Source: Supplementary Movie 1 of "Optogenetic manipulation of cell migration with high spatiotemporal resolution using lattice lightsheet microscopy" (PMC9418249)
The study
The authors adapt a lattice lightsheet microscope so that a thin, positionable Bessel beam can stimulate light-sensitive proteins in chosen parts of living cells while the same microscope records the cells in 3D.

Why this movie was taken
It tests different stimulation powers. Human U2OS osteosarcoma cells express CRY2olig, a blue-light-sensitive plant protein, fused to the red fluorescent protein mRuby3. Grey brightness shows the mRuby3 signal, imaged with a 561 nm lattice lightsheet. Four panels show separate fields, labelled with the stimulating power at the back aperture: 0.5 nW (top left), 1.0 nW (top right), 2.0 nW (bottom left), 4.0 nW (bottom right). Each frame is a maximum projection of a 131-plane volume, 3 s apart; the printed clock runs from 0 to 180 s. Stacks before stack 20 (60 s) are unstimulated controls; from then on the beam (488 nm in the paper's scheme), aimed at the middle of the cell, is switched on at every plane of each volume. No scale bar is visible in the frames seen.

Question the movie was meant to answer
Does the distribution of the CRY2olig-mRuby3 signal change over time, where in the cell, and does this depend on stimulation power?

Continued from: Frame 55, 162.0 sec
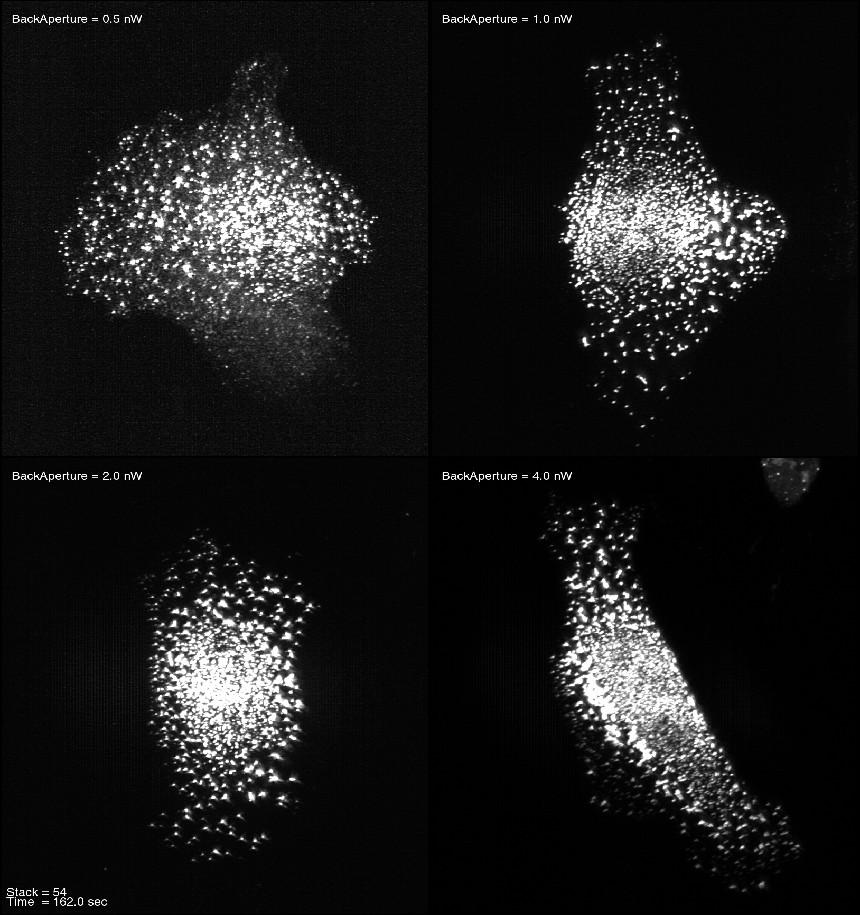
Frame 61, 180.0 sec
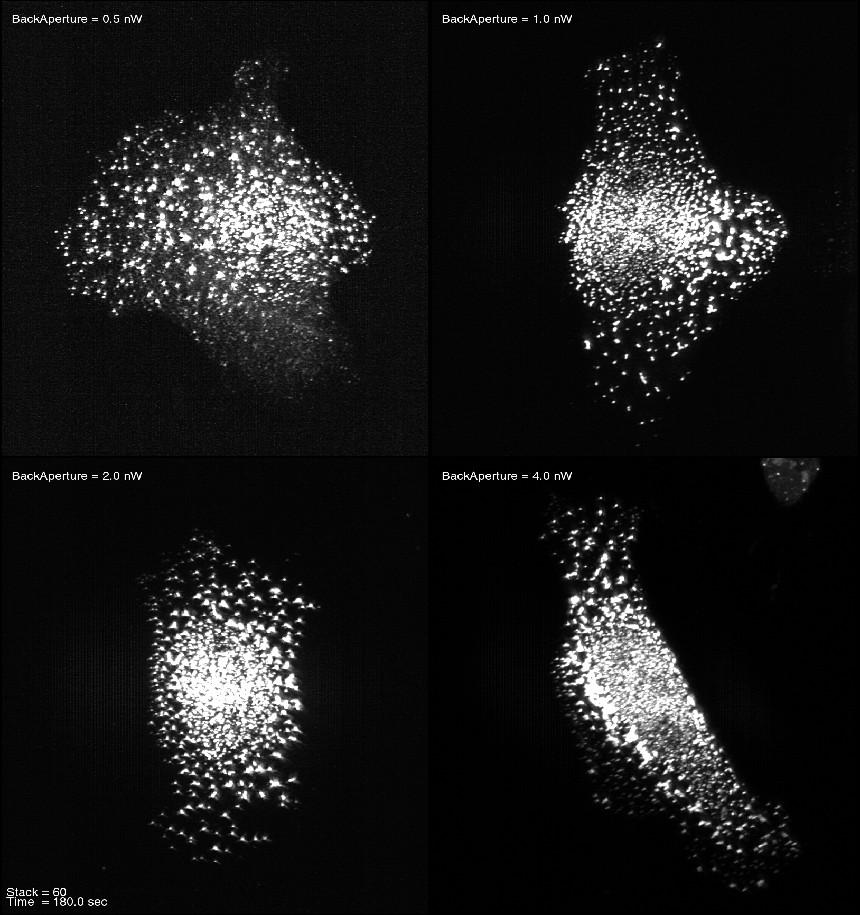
CRY2olig in the 0.5 nW cell is still leaving its dispersed pool as the movie ends. The haze in the late-responding lobe and the narrow end thins a little more, and the fine puncta there stand out slightly better. They remain much smaller than the mid-cell clusters, which probably hold most of the protein by now, though bleaching may account for some of the lost haze.

The 1.0, 2.0 and 4.0 nW cells appear close to a plateau in how much protein is clustered, with little free protein left. Their fine nuclear clusters mostly hold position, probably held by crowding, but cytoplasmic clusters toward the ends still move and gather into a few larger, sometimes elongated groups.

Over the whole movie, clustering begins in mid-cell and ends nearly cell-wide at every power, and cytoplasmic clusters at the ends then become fewer and larger. Power seems mainly to set the delay and speed of spread, but with one cell per power, expression could also contribute. Without a dark period after stimulation, reversibility remains untested, and activated-protein diffusion cannot be fully separated from stray light.

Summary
CRY2olig is a light-sensitive plant protein. In other work, blue light makes its molecules bind one another and gather into clusters. From 0 to 57 s, under 561 nm imaging alone, the four main cells kept it mostly dispersed in cytoplasm and nucleus. At 60 s, in the first volume with the blue beam, the 2.0 nW cell formed puncta across mid-cell and the 1.0 nW cell formed a few. By 63 s the 1.0, 2.0 and 4.0 nW cells all had a clustered band, which widened by 66 s as their ends dimmed. Clusters reached both ends by about 75 s at 4.0 nW, 81–84 s at 2.0 nW and 93 s at 1.0 nW. The 0.5 nW cell first clustered in its nucleus at about 69–75 s, then in mid-cell cytoplasm, and sparsely in its last lobe after 150 s. Clusters probably grow by capturing free protein until little remains. In the three higher-power cells, cytoplasmic clusters toward the ends then kept joining and became fewer and larger, while nuclear ones stayed fine.

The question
Yes, the distribution changes: dispersed protein becomes clusters, starting at mid-cell in nucleus and cytoplasm and spreading outward. The quiet baseline (0–57 s), the onset (60–63 s) and the band with smooth ends (66 s) show this clearly. The speed of spread follows power in these four cells. At 66 s the band at 2.0 and 4.0 nW was about 1.2 and 1.4 times as wide as at 1.0 nW, the cells filled in the same order, and the 0.5 nW cell started later and spread much more slowly. The exact onset does not follow power, since 2.0 nW gave distinct puncta before 4.0 nW. With one main cell per power, expression, thickness, cell shape and beam alignment could contribute. Low power delayed clustering without keeping it local.

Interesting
First, the unstimulated neighbour in the 4.0 nW field keeps the same puncta in the same places for all 180 s and only dims modestly, mostly just after the beam starts. Such stillness suggests a dead or unresponsive cell, so it is a poor control for stray light. In another recording of the study, a neighbour outside a 445 nm beam did cluster, so stray light may contribute to the spread. Confidence in the stillness is high, in its cause low. Test: aim the beam beside a healthy cell.

Second, over 78–180 s the puncta at one end of the 4.0 nW cell fall to about half their number and roughly double in mean area, while nuclear clusters stay fine and hold their places. Chromatin may restrict merging. CRY2olig also gathers at sites resembling nuclear speckles in HeLa cells (PMC5482817), which might anchor nuclear clusters and explain the nuclear lead at 0.5 nW; a weakly stimulated cell under 514 nm light in another recording of the study also clustered first in its nucleus. The pattern is clear, the cause uncertain. Test: track single clusters in 3D with a speckle marker and loosened chromatin.

Third, the last lobe of the 0.5 nW cell loses over half of its signal before it clusters, much faster than it faded before the beam. This suggests that free protein drains into mid-cell clusters and activated protein arrives slowly. Confidence is moderate, since stray light or some bleaching could contribute. Test: photoactivate tagged protein in the lobe, and stop the beam after one volume.

